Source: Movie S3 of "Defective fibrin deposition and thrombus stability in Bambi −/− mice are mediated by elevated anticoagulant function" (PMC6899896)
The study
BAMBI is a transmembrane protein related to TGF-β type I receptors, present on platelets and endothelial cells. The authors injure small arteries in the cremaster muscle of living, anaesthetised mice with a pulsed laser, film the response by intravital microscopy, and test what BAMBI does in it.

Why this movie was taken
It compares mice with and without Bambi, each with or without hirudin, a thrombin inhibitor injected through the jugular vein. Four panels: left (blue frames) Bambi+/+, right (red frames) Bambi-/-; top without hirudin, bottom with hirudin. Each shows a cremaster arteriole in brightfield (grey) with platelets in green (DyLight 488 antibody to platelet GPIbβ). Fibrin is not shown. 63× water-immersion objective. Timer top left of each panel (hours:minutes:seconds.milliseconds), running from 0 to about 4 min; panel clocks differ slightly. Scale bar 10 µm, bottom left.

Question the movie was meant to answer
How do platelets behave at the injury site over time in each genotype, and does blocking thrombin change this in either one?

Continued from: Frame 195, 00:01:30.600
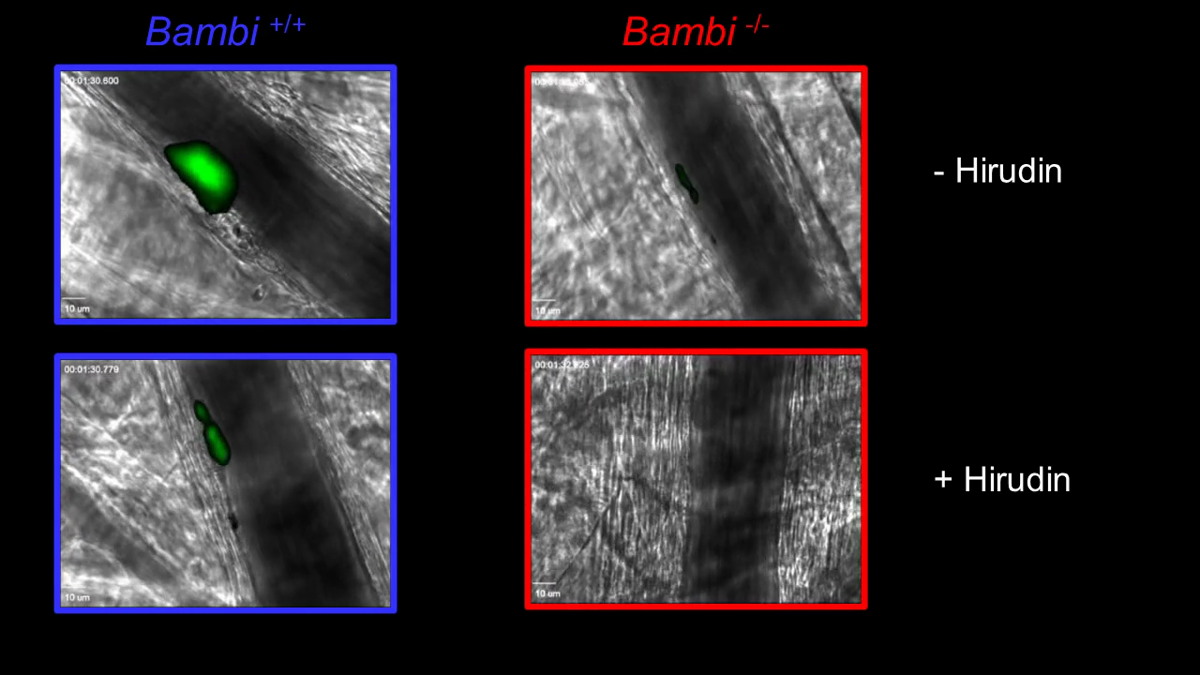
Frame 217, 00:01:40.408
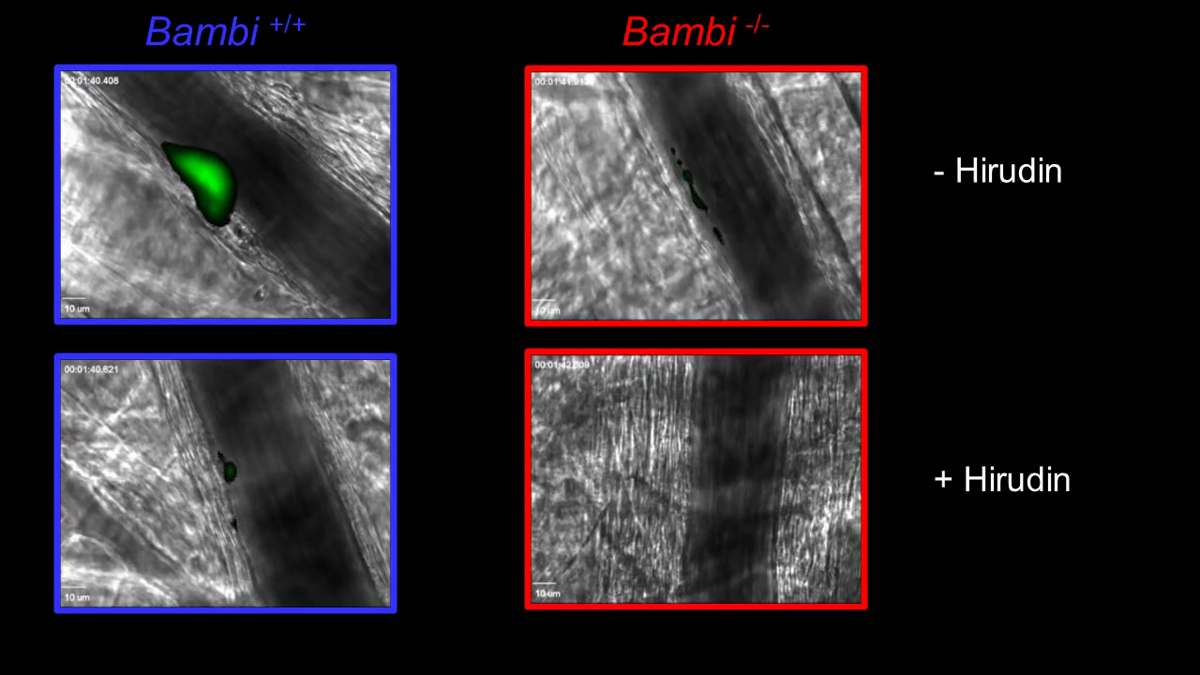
The thrombin-blocked Bambi+/+ vessel completes another cycle of capture, growth and embolization. Its smaller platelet lobe is lost within 1.4 s without visibly enlarging the other, so it was probably shed rather than merged. The remaining cluster brightens over about 5 s as platelets stack, extends a small point along the wall by 1:38, and is almost gone 1.4 s later. A similar point preceded the previous loss about 17 s earlier. Both points lie at the end opposite to the direction in which masses in this vessel lengthen and shift, so this is probably the upstream anchor being pulled into a tether before it fails. A speck remains where the point lay, and a new cluster appears there by 1:40.6, so a remnant probably seeds regrowth.

The untreated Bambi+/+ thrombus keeps its core but lengthens over the granular wall, first as a narrow edge that then fills and brightens, through added or shifted platelets.

In untreated Bambi-/-, the streak gives way to changing specks, ending as a dim chain along more of the wall: capture spreads, but stacking still fails. The hirudin-treated knockout stays bare.

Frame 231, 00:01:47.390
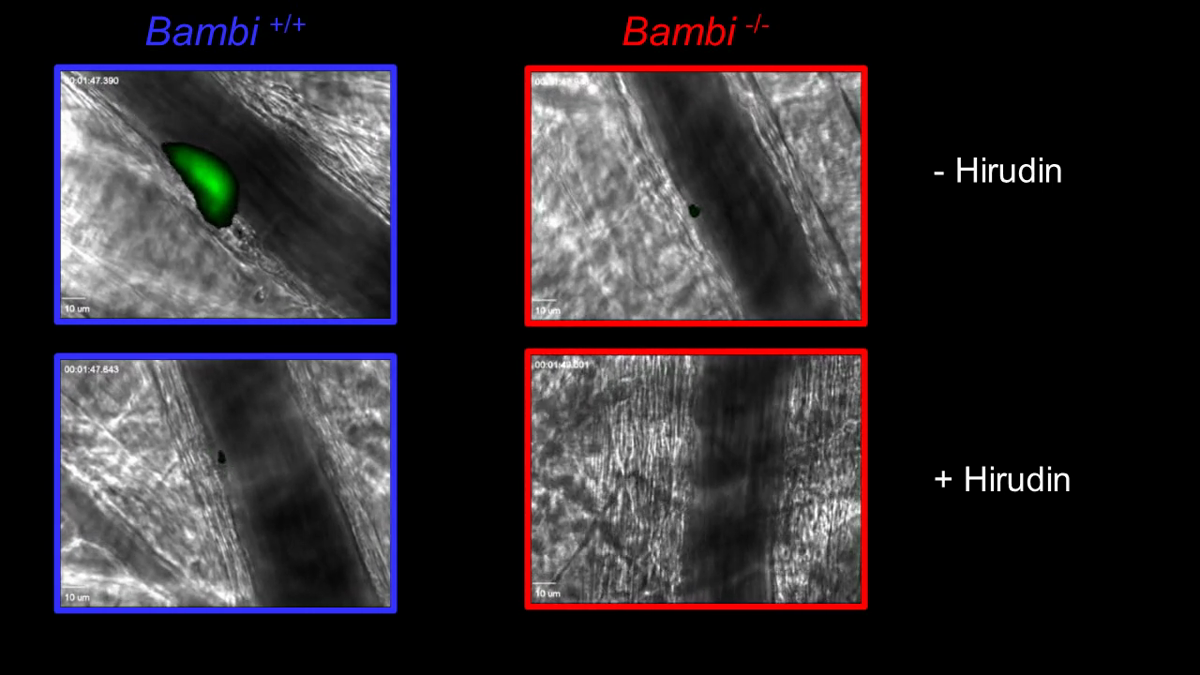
Platelet retention fails again in the untreated knockout and in thrombin-blocked Bambi+/+, this time while both aggregates are still small. In untreated Bambi-/-, the dim chain joins into one thicker streak by about 1:43 as platelets fill its gaps, but within the next 1.4 s most of it is gone. A small cluster stays on the wall for the next 4 s or so without growing. The loss was therefore partial, and one patch probably holds platelets better than its surroundings.

With hirudin, the Bambi+/+ cluster stays compact for about 1.4 s, shrinks to a speck, and is undetectable by about 1:45 before a dim speck returns. Loss at this size weakens drag on a large mass as the sole explanation; weak bonds, or waning activation of the wall, may matter more.

The untreated Bambi+/+ thrombus keeps its core while its tapered end rounds and fills slightly, so only its rim visibly remodels. The hirudin-treated knockout remains bare.

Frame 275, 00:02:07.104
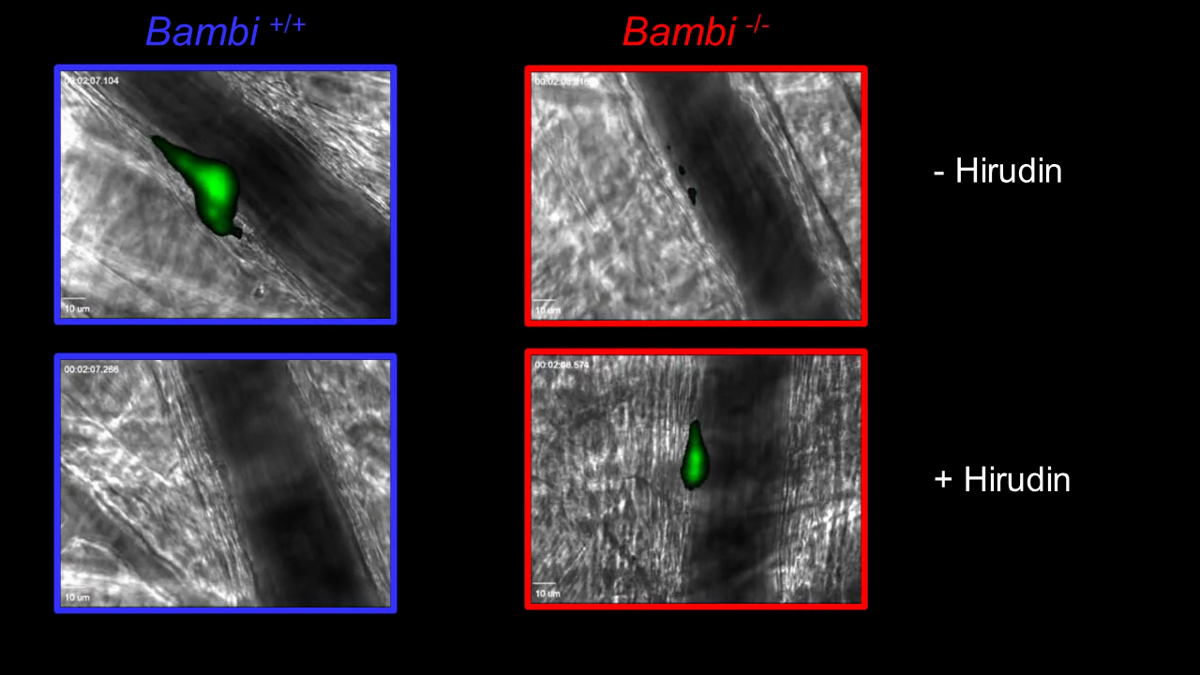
Platelets in the thrombin-blocked knockout now build a substantial aggregate, showing that neither BAMBI nor, if inhibition is complete, thrombin is strictly needed for stacking. A speck appears by about 1:52 and stays a small, dim cluster until about 2:01.5. By 2:06 it is a larger, brighter oval, then a teardrop with a tip drawn along the wall. This slow start then rapid growth would fit platelets recruiting one another through ADP and thromboxane, although defocus near 2:01 could hide some signal. So late a start weakens my earlier suggestion that this injury had quieted; whether the mass holds is untested.

Thrombin-blocked Bambi+/+ platelets instead leave the wall almost bare from about 1:54, with only a fleeting speck, consistent with waning adhesiveness. In untreated Bambi-/-, a streak at about 1:54 falls back to specks: capture without retention.

The untreated Bambi+/+ tapered end stretches into a long tail and a small spur forms at the opposite end. Platelets are probably being added and pulled along the wall around a firmly held core. The core's GPIbβ signal steps up at about 2:00 in a single 1.4 s sample, as the brightfield wall sharpens, so a focus shift explains that better than sudden stacking.

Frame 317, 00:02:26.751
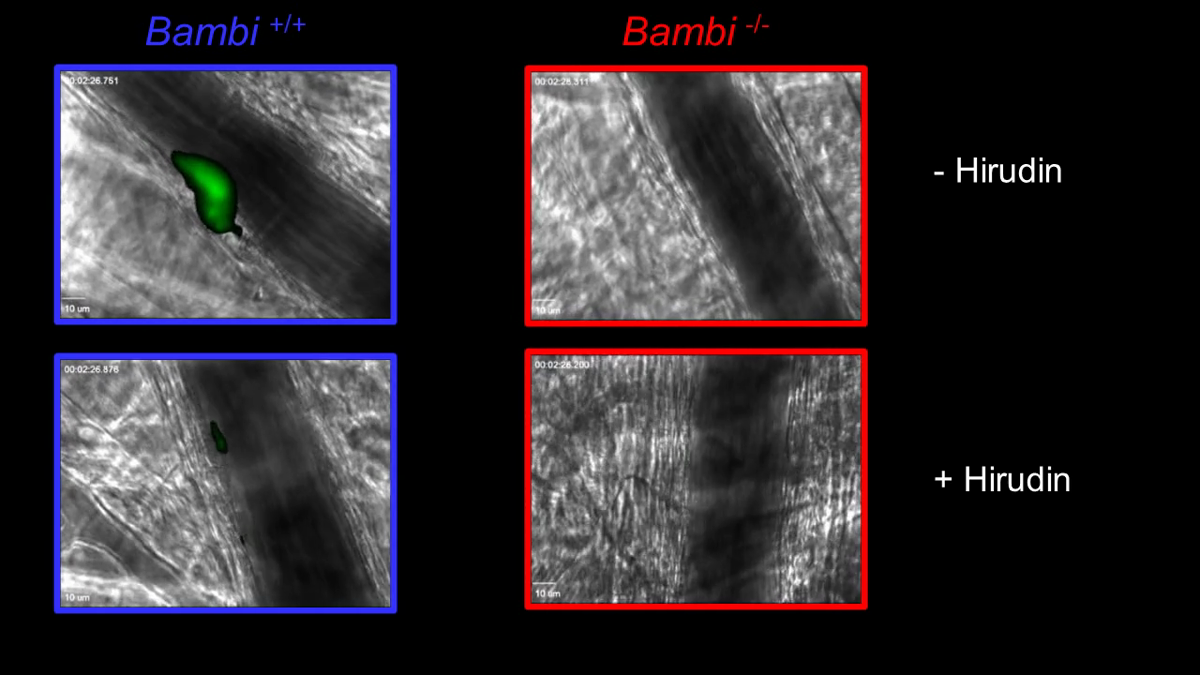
The thrombin-blocked knockout fails the retention test its thrombus posed: platelets stack into a larger, brighter teardrop by 2:12.8, and 1.4 s later only a dim speck remains. Loss this fast means the mass embolized, even though it had grown for about 11 s. A thin streak appears in the next sample, about 10 µm from that speck, where the base of the thrombus had been. It is probably freshly captured platelets, so the wall stays adhesive, but it too is lost within about 1.4 s and only specks follow. Even a late, dense aggregate is therefore not secured.

With hirudin, Bambi+/+ platelets return after a nearly bare interval, forming a small, dim cluster by 2:24 that is still there at 2:26.9. This weakens my earlier suggestion of waning adhesiveness. Untreated Bambi-/- platelets make only brief contacts, and the wall ends bare.

The untreated Bambi+/+ thrombus loses the tip of its tail by about 2:13, then its shortened end broadens while the mass and small spur stay attached. Its core GPIbβ signal dims, perhaps from platelet redistribution or loss, or from bleaching or focus. It alone has kept its platelets for over a minute and a half.

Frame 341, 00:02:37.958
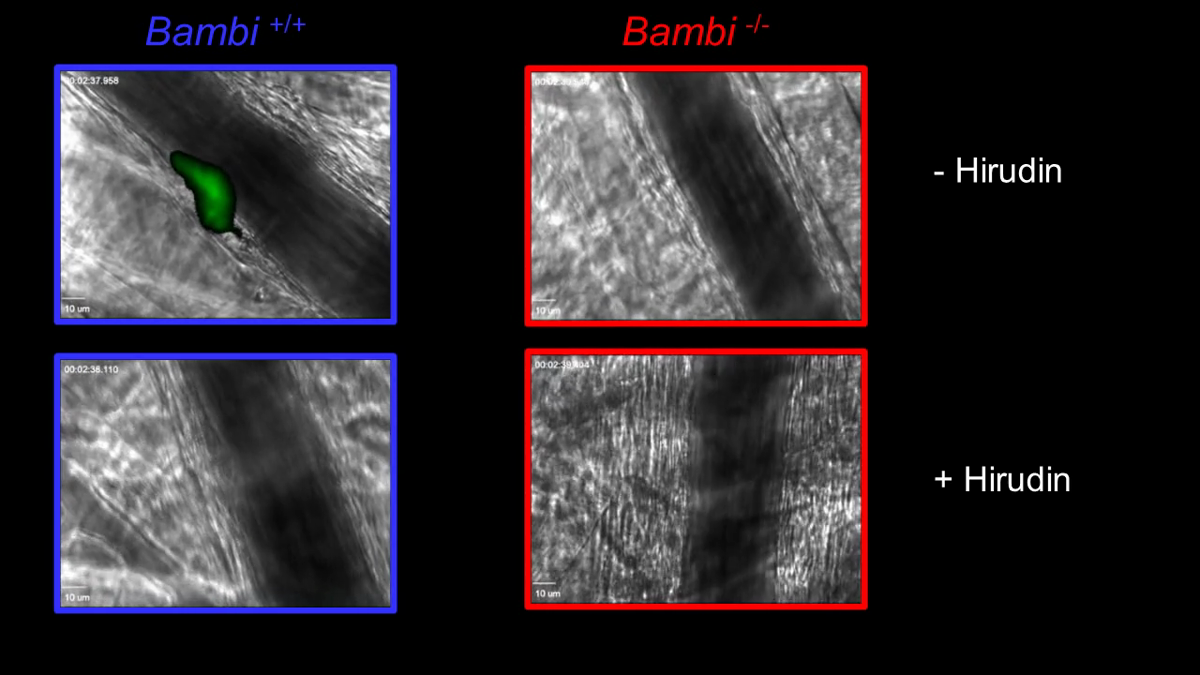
Only the vessel with both BAMBI and unblocked thrombin still holds platelets: by 2:38 the other three walls are bare. With hirudin, the small Bambi+/+ cluster lasts until about 2:28 and falls to a speck by 2:31. The speck enlarges slightly near 2:34 and is gone by 2:36.7. Platelets can thus still attach, but without stacking, so weak bonds or a quieting wall explain this loss better than drag on a large mass.

The untreated Bambi+/+ thrombus keeps its site and spur, while its lumen-facing edge draws in slightly toward the tapered end. In other work with this injury, a packed, thrombin-activated core carries a looser, ADP-dependent shell, so a few shell platelets have probably left. Core GPIbβ signal keeps dimming although the outline barely shrinks, which may be bleaching or thinning in depth, not necessarily loss.

Neither knockout gains a visible aggregate. Their matching bareness gives no sign of a hirudin effect here, since there is no thrombus left to destabilise.

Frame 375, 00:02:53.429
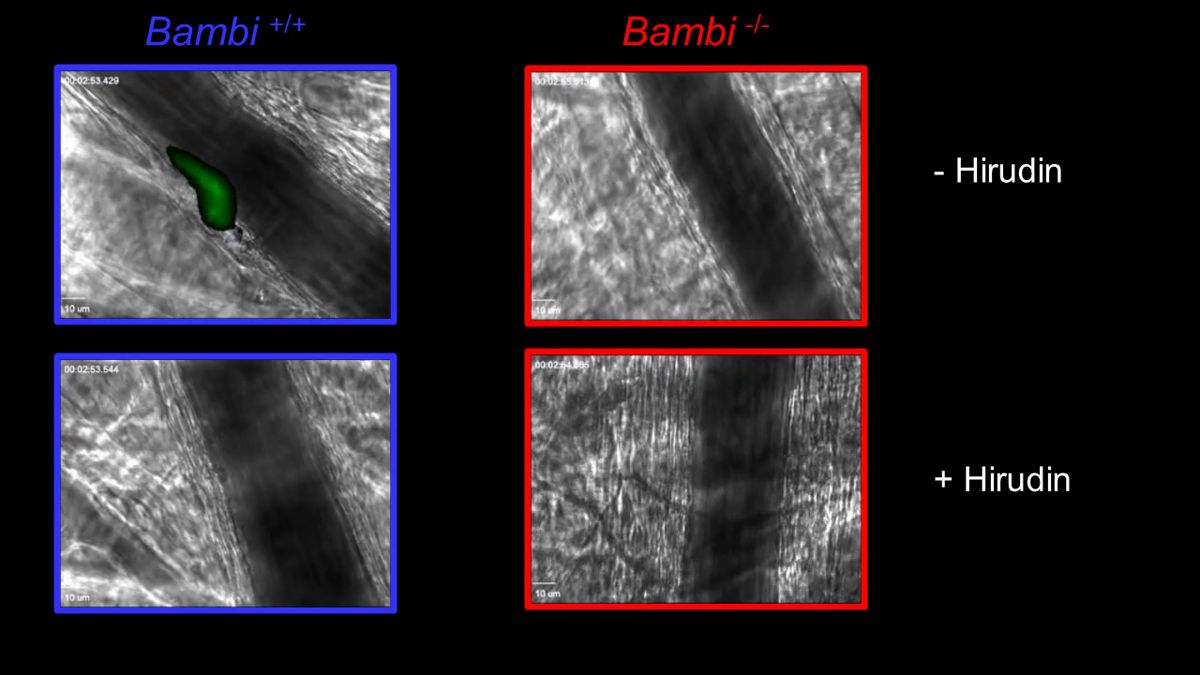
The retained Bambi+/+ thrombus is now slimming rather than breaking away, while the other walls catch platelets only briefly. Its tapered end narrows to a point lying along the wall, and its spur dwindles to a faint remnant beside the granular injured wall, yet the main mass stays put. Loosely held edge platelets are probably leaving, perhaps while platelet contraction draws the rest together. GPIbβ signal keeps dimming throughout, so packing alone cannot explain the change; platelet loss, thinning in depth or bleaching could.

With hirudin, a Bambi+/+ speck at 2:41 is gone by 2:43.7, then a small elongated cluster appears elsewhere on the same wall at 2:48 and is lost by 2:50.7. This supports separate adhesive patches and argues against a fully quieted wall. In untreated Bambi-/-, a dim cluster lasts from about 2:41, shrinks and is lost by 2:51, so capture persists but stacking fails. The hirudin-treated knockout shows no visible aggregate.

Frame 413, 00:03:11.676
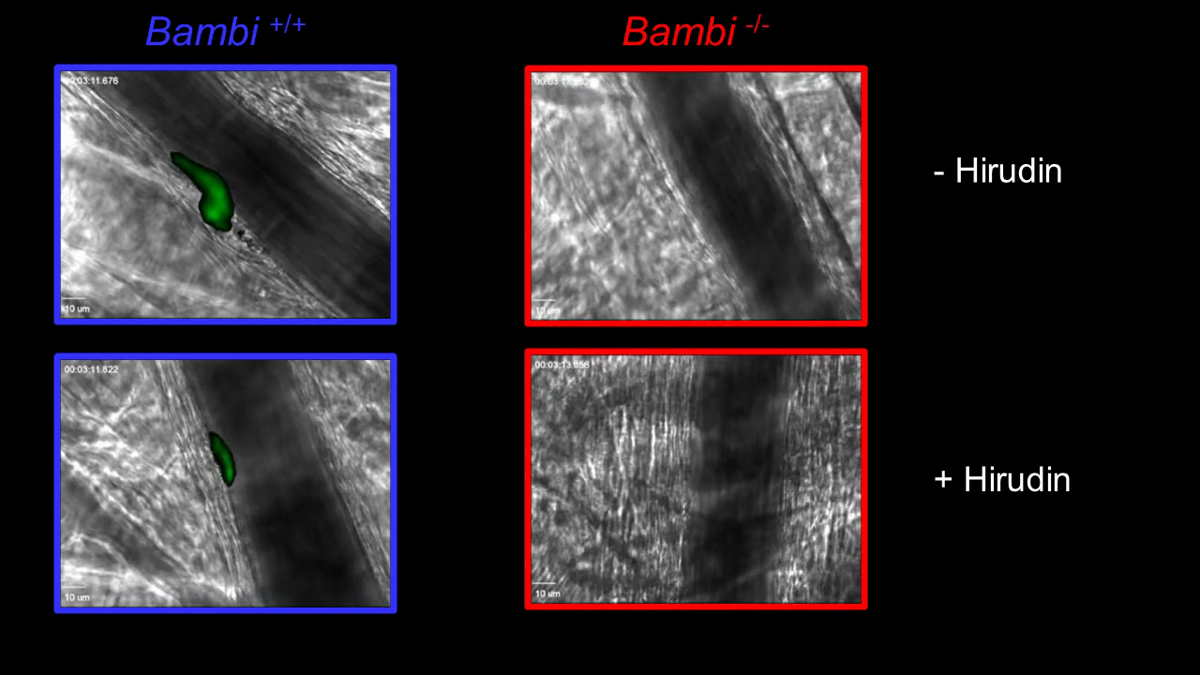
Nearly three minutes after the probable injury, the thrombin-blocked Bambi+/+ wall can still start thrombi. Platelets form a compact cluster by 2:59, leave barely a trace within the next 1.4 s, and are gone by 3:05. A dim streak then appears by 3:09 and thickens into a brighter, elongated mound by 3:12. This further weakens the idea that the wall is quieting; weak retention still fits best, and the new mound's hold is untested.

The untreated Bambi+/+ thrombus keeps its site as its waist narrows slightly, probably through edge loss or platelet contraction. Its core GPIbβ signal recovers a little early on, but the surrounding tissue comes into sharper focus at the same moment, so this need not mean tighter packing.

In untreated Bambi-/-, a dim speck appears by 3:03, enlarges slightly by 3:06, shrinks and disappears: a few platelets stick, but recruitment does not take off. The hirudin-treated knockout stays bare, so the two knockouts still offer no thrombus on which to compare thrombin's effect.

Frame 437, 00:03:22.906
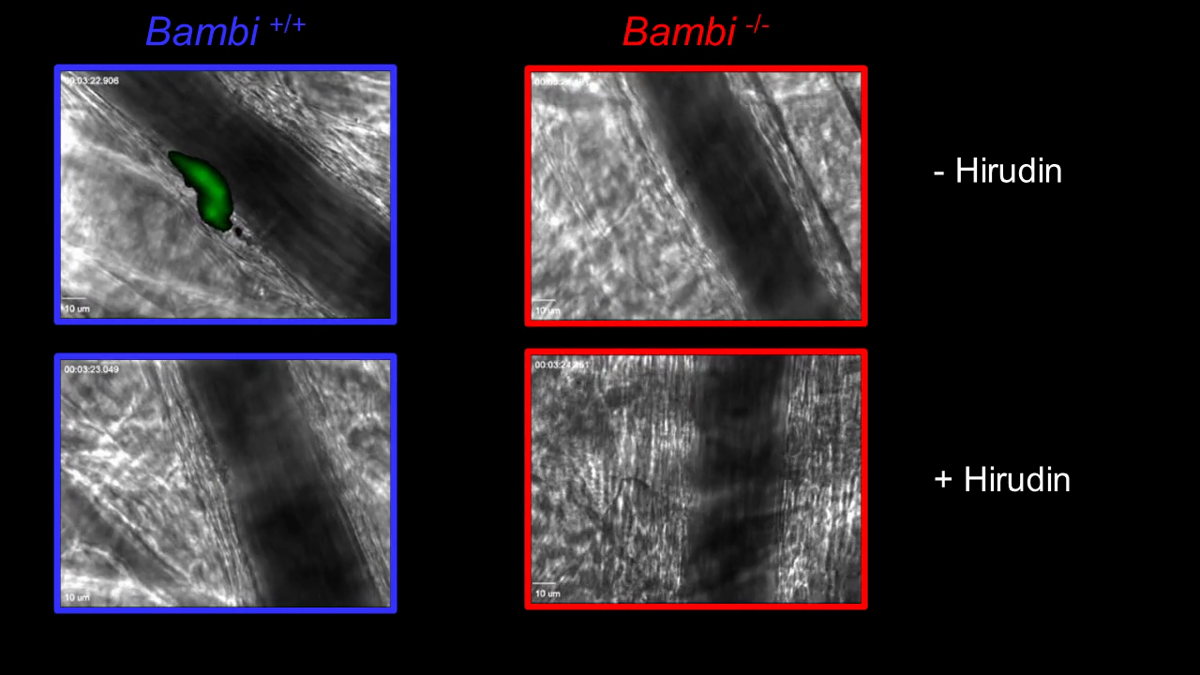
Thrombin-blocked Bambi+/+ platelets fail the retention test set by their new mound. It enlarges slightly by 3:13.2, then is gone within 1.4 s with no detectable GPIbβ signal left, so the break was again probably at the wall. Only brief, dim specks follow, at about 3:16, 3:18.8 and 3:21.6, and the wall ends bare, so growth is slower to restart than after the embolus at 1:22, though earlier lulls were followed by new growth.

The untreated Bambi+/+ thrombus stops slimming. Its waist and tapered end broaden, and GPIbβ signal brightens in that end while the core changes little and the base stays put. Platelets are probably being added or shifted along a held mass, so the earlier narrowing was not a one-way retraction; a focus change could add to the brightening.

In untreated Bambi-/-, a dim speck lasts less than about 3 s, and the hirudin-treated knockout stays bare. Firm anchorage thus remains confined to the vessel with both BAMBI and unblocked thrombin.

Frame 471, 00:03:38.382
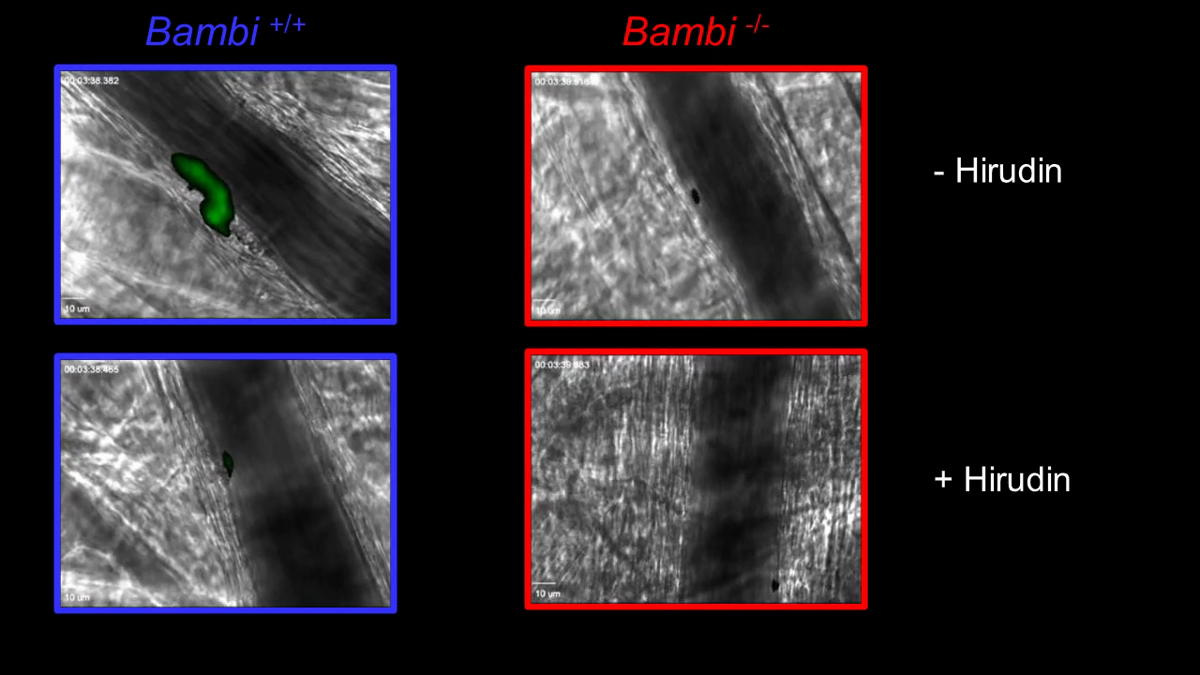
Platelets in the untreated knockout now stay attached without building a thrombus. By 3:27 on that panel's clock a small, dim cluster forms on the wall, and it is still there at about 3:40, only slightly longer. Firm anchorage is therefore not wholly confined to the untreated Bambi+/+ vessel, as I wrote last time, although so small a cluster meets little drag and its platelets may be exchanging. Its weak GPIbβ signal suggests that platelet-on-platelet recruitment is the failing step here.

With hirudin, Bambi+/+ platelets show the opposite pattern: a cluster forms by 3:26, enlarges by 3:27, and is gone by 3:30. A small, dim one returns near 3:33 and only fluctuates in size, so the sparser capture I noted was another lull.

The untreated Bambi+/+ thrombus keeps its mass, while its waist narrows again and its tapered end becomes blunter, probably as loose platelets shift or leave around a held core. The hirudin-treated knockout gains one late speck, too brief to interpret.

